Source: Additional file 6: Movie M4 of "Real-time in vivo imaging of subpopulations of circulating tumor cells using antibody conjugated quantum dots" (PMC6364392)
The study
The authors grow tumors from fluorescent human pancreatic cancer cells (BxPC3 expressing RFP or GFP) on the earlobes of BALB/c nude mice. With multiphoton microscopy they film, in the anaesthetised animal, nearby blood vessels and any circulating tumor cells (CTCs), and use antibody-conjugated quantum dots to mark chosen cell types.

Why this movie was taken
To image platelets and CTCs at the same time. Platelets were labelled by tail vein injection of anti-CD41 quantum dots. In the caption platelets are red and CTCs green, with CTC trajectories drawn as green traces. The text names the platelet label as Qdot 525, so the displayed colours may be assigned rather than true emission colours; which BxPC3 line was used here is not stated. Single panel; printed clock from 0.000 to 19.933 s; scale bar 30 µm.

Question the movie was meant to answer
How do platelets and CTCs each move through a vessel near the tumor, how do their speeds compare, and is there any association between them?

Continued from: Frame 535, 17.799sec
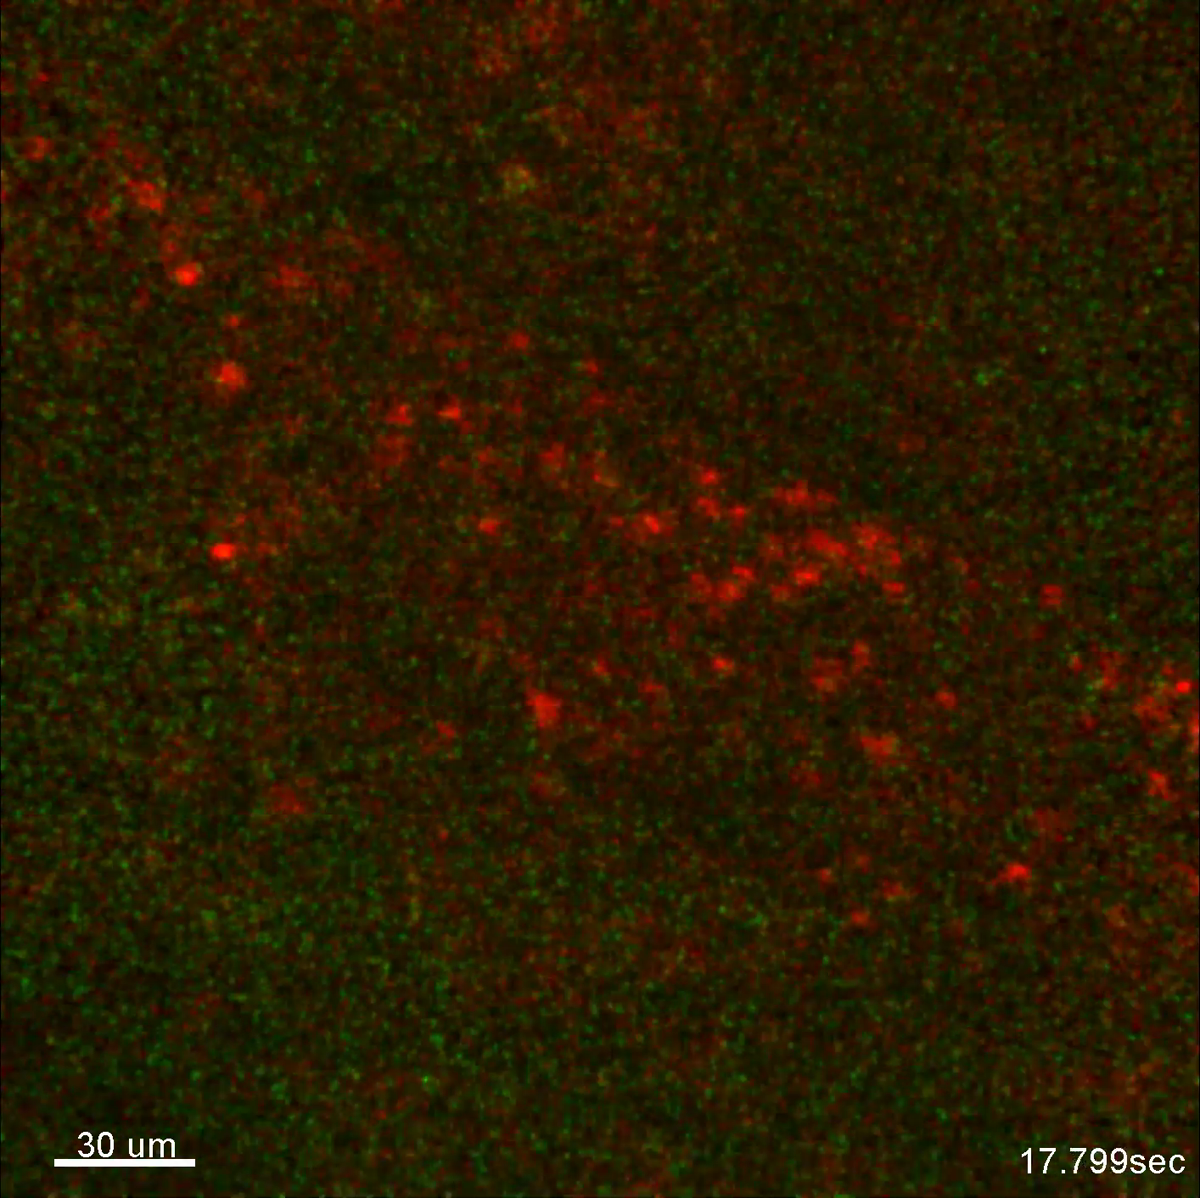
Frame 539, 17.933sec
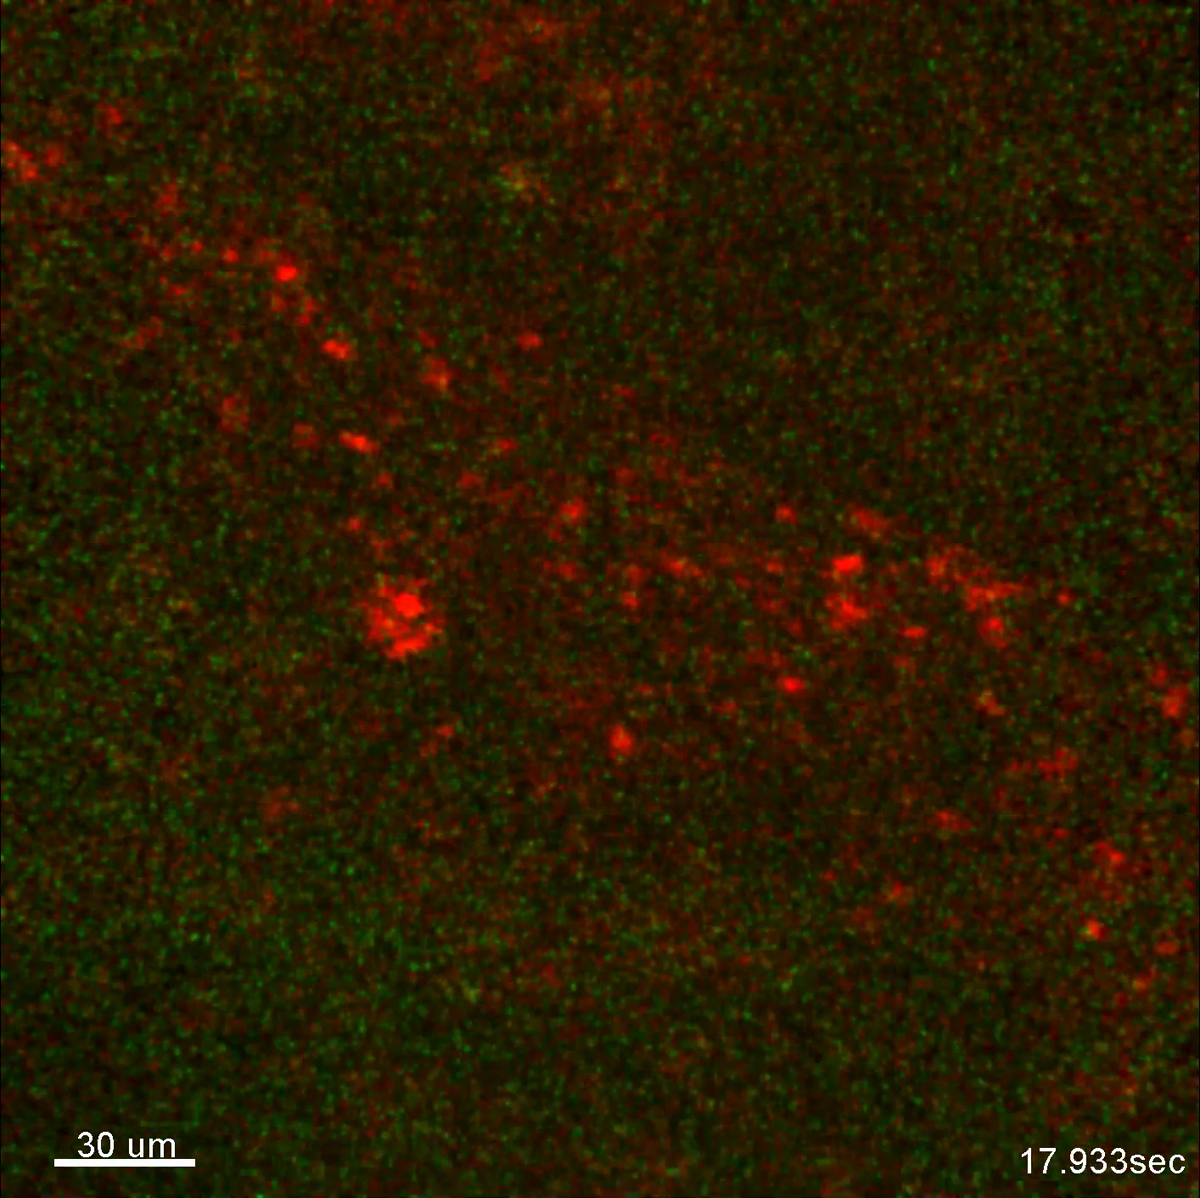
A large body dotted with CD41-positive spots now enters focus, probably a platelet aggregate or a cell carrying platelets. Faint, scattered signals near the lower margin upstream become a compact cluster by 17.899 s and a roughly 16 µm, ring-like group by 17.933 s. Aggregation is not needed to explain so fast a change; a body tilting or drifting into the focal plane would do it. Platelets around a large cell would give this ring, so a leukocyte or coated CTC is possible, as is a circulating megakaryocyte, which carries CD41 itself. The tumor-cell channel shows no clear signal inside it and no CTC is marked.

Flow carries this body at roughly 400 µm/s in the last step, so it is not arresting. Two platelets nearby speed up from about 130-175 to 300-425 µm/s after 17.866 s, and one farther downstream roughly from 55-130 to 170 µm/s. This shared surge supports the heartbeat explanation. The crowded downstream patch spreads out as it moves, which favours a loose group over a fused aggregate.

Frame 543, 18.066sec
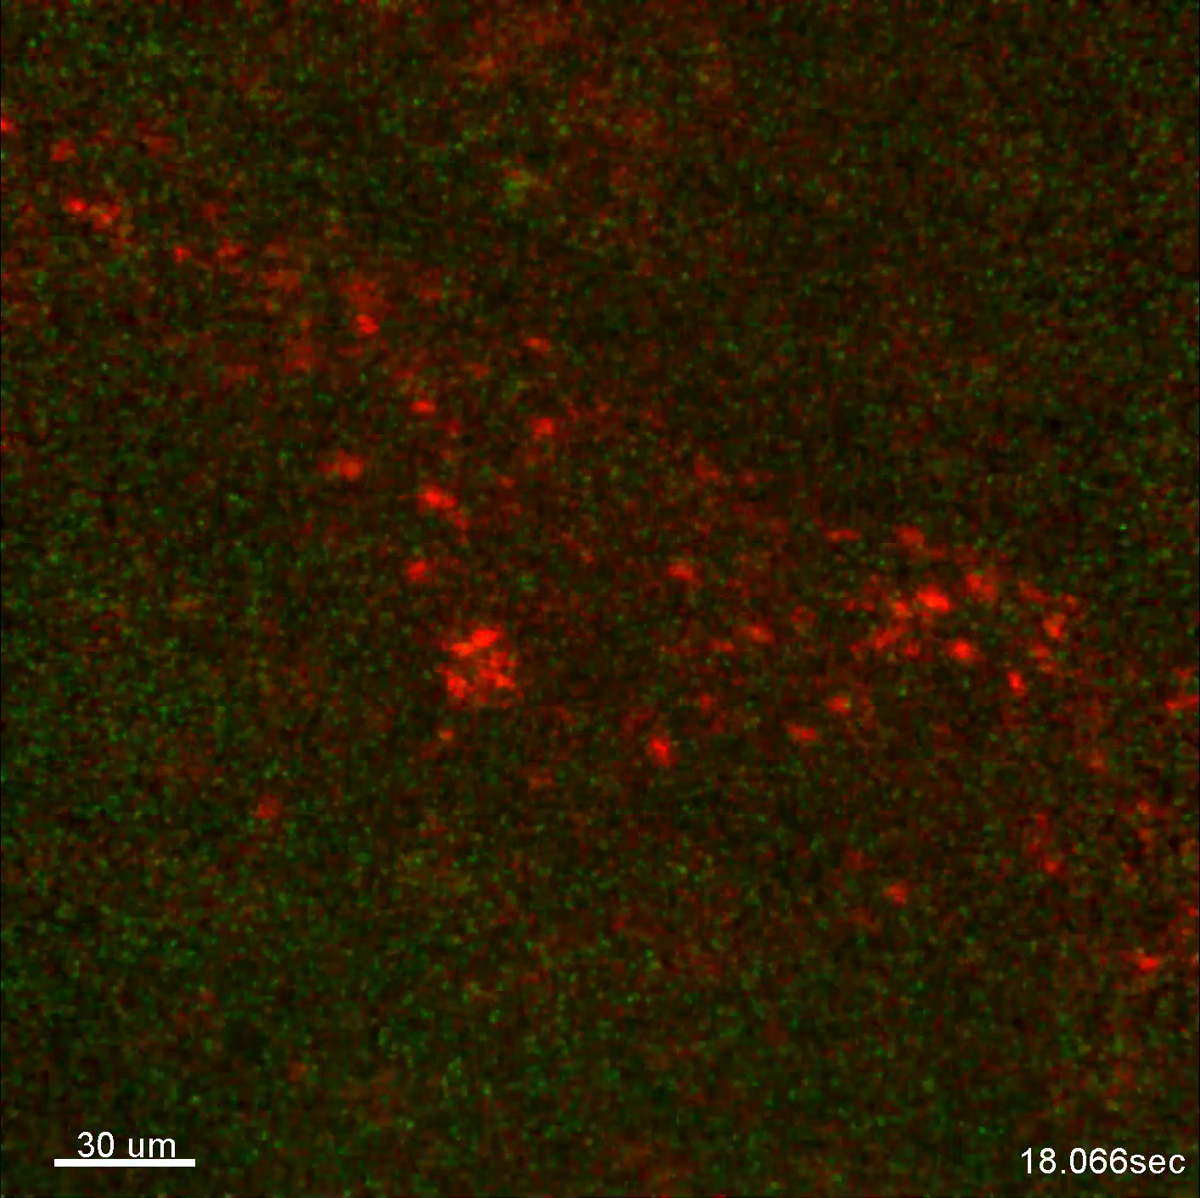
Blood flow keeps carrying the large CD41-positive body, but more slowly, and its neighbours slow with it, so wall contact is not needed to explain the change. It covers about 19 µm at roughly 145 µm/s, down from the 400 µm/s estimated as it entered focus. A platelet just above it averages about 150, one farther into the stream 200, and one nearer the lower margin 63 µm/s. All four are slowest in the final step, as expected if the surge was a pressure pulse now fading, with wall drag setting each cell's pace.

The body stays about 16 µm wide while its spots rearrange around darker gaps. Platelets on a turning cell would look like this, although a tumbling, loose aggregate still could too. It shows no distinct tumor-cell signal and no CTC marker, so I cannot call it a coated CTC.

Two faint platelets in the side venule beyond the lower margin hold still as others pass. Its contents have advanced mainly during the slow surges, so stalled flow explains their rest without tethering; neither gathers an aggregate.

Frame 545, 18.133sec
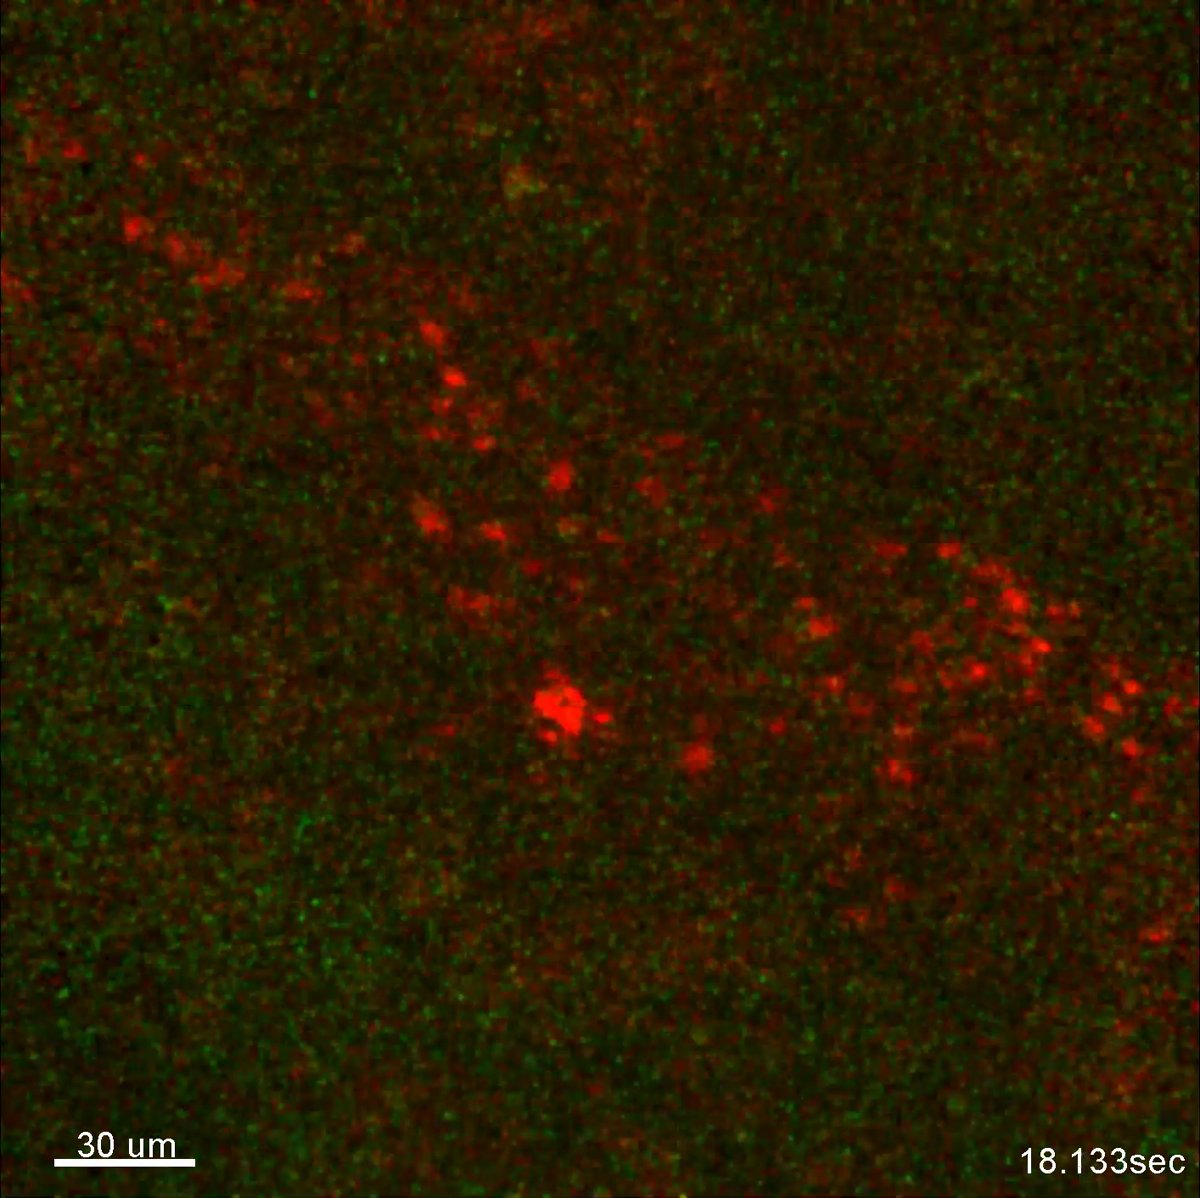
The pressure pulse returns: flow speeds the large CD41-positive body and its neighbours together. The body travels about 19 µm at roughly 290 µm/s, twice its previous average, going from about 320 to 270 µm/s within the interval. A platelet just upstream keeps close to that pace, while one ahead near the lower margin rises from about 63 to 130 µm/s. A surge near 17.9 s, a slowing by 18.07 s and this recovery suggest a cycle of roughly 0.2 s, matching the quick pulses seen near 5.4-5.8 s and so probably the same heartbeat.

The body's gapped cluster becomes a bar, then a dense patch about 12 µm across with a spot beside it. Rotation or a focus shift explains this better than platelets packing together in under 0.1 s, and a deforming aggregate remains possible. It shows no distinct tumor-cell signal, and no CTC is marked.

Both resting platelets remain in the side venule within about 1-2 µm, the upstream one very faint, so the heartbeat pulse does not dislodge them.

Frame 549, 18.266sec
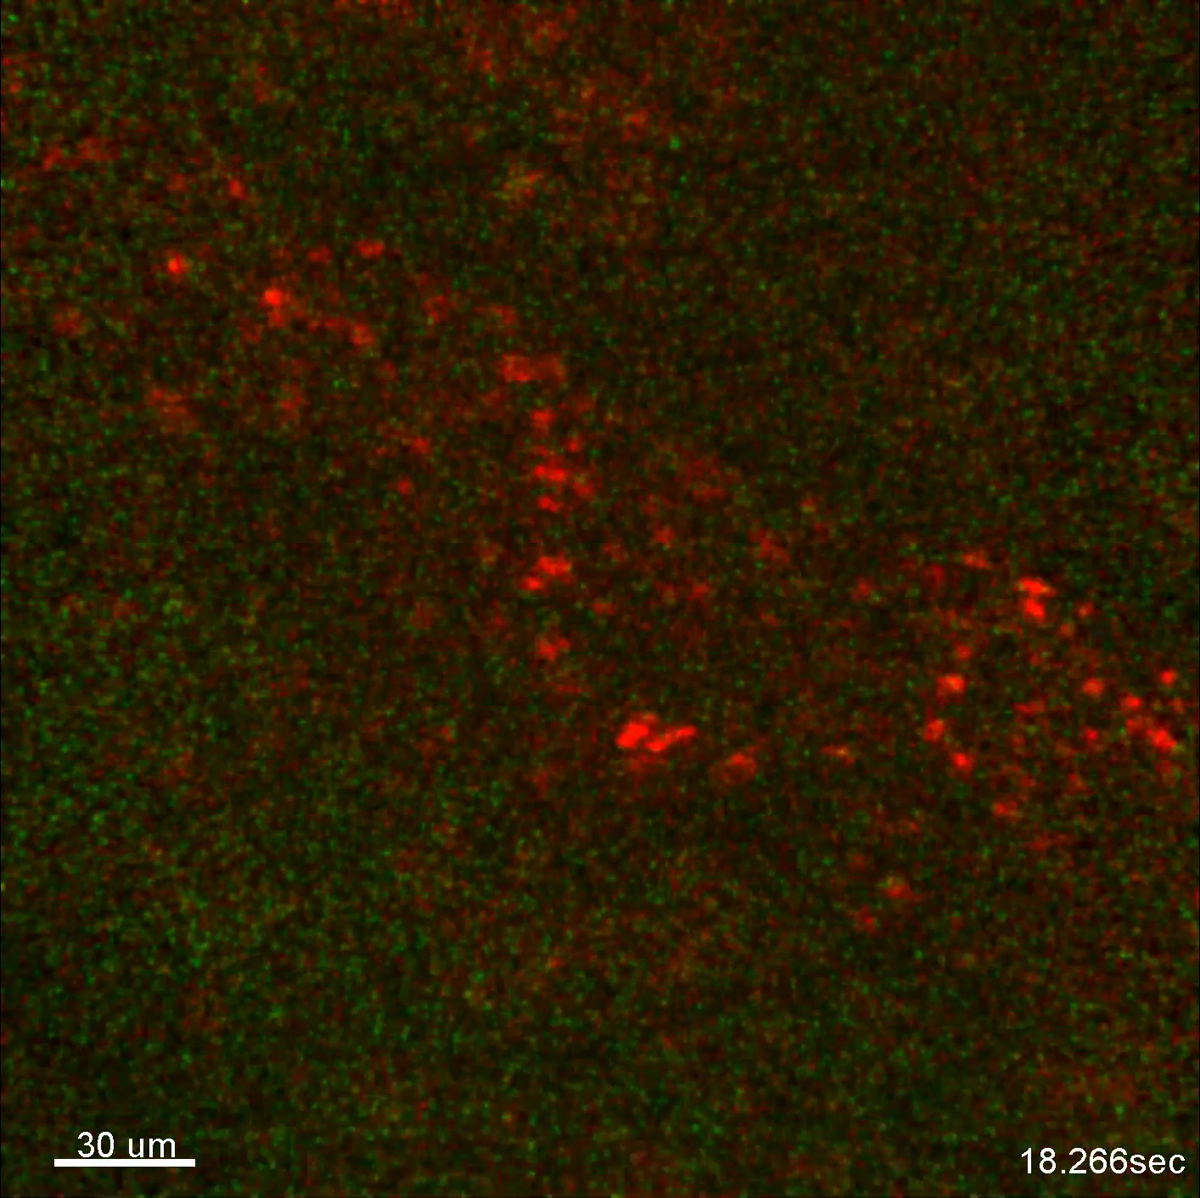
The large CD41-positive body slows again, and its outline now favours a loose platelet aggregate over my earlier picture of a platelet-coated round cell. It travels about 20 µm at roughly 155 µm/s, about half its previous pace, falling from about 185 to 130 µm/s. Meanwhile its compact patch opens into two lobes, then oblique bars about 16 µm long and 7 µm across, lying roughly along the flow. Shear could stretch or turn a loosely joined group this way, though a tilting, patchily coated cell leaving focus is still possible. No distinct tumor-cell signal or CTC marker accompanies it.

The neighbour ahead also slows, from about 130 to 65 µm/s, while a mid-stream platelet averages about 190 µm/s. This shared fall after the second surge again fits a heartbeat. The body closes its gap on the neighbour from about 29 to 18 µm, as unequal wall drag would allow; they do not touch.

Two platelets in the side venule beyond the lower margin stay within about 2 µm, as expected while its flow is stalled.

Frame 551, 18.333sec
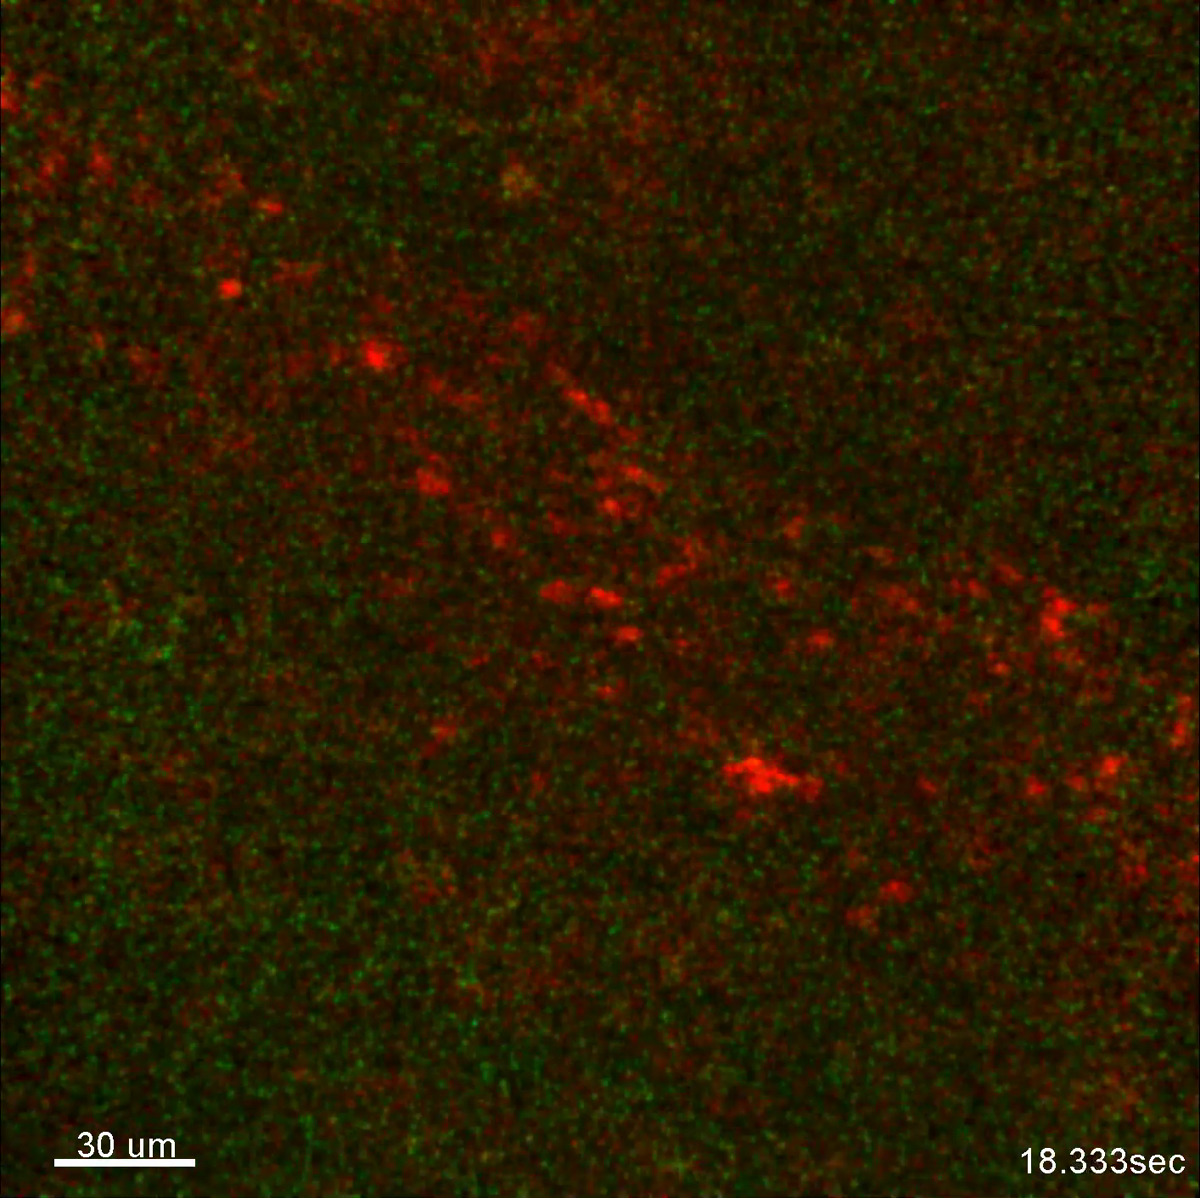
The heartbeat explanation gains its best support yet: a third surge carries the large CD41-positive body and its neighbours forward together. The body covers about 26 µm at roughly 390 µm/s, jumping from about 130 to 430 and then easing to about 350 µm/s. A platelet upstream averages about 380 µm/s and also slows in the second half. Surges beginning near 17.9, 18.1 and 18.3 s suggest about five beats per second, close to the 309-330 beats per minute reported for mice under ketamine-xylazine (PMC13104790), although the anaesthetic used here is not stated.

The body catches the slower platelet ahead, which averages about 240 µm/s, and their signals now meet. Unequal wall drag can produce such an encounter, but overlap at different depths is possible, and binding would require them to stay together. The body loosens, then gathers without a tumor-cell signal, still favouring a deformable aggregate.

Downstream, an arc of three platelets shears: its innermost member covers about twice the distance of the one nearest the lower margin. Two platelets in the side venule beyond that margin stay within about 1 µm despite the surge, so heartbeat pressure alone does not restart its flow. No CTC is marked.

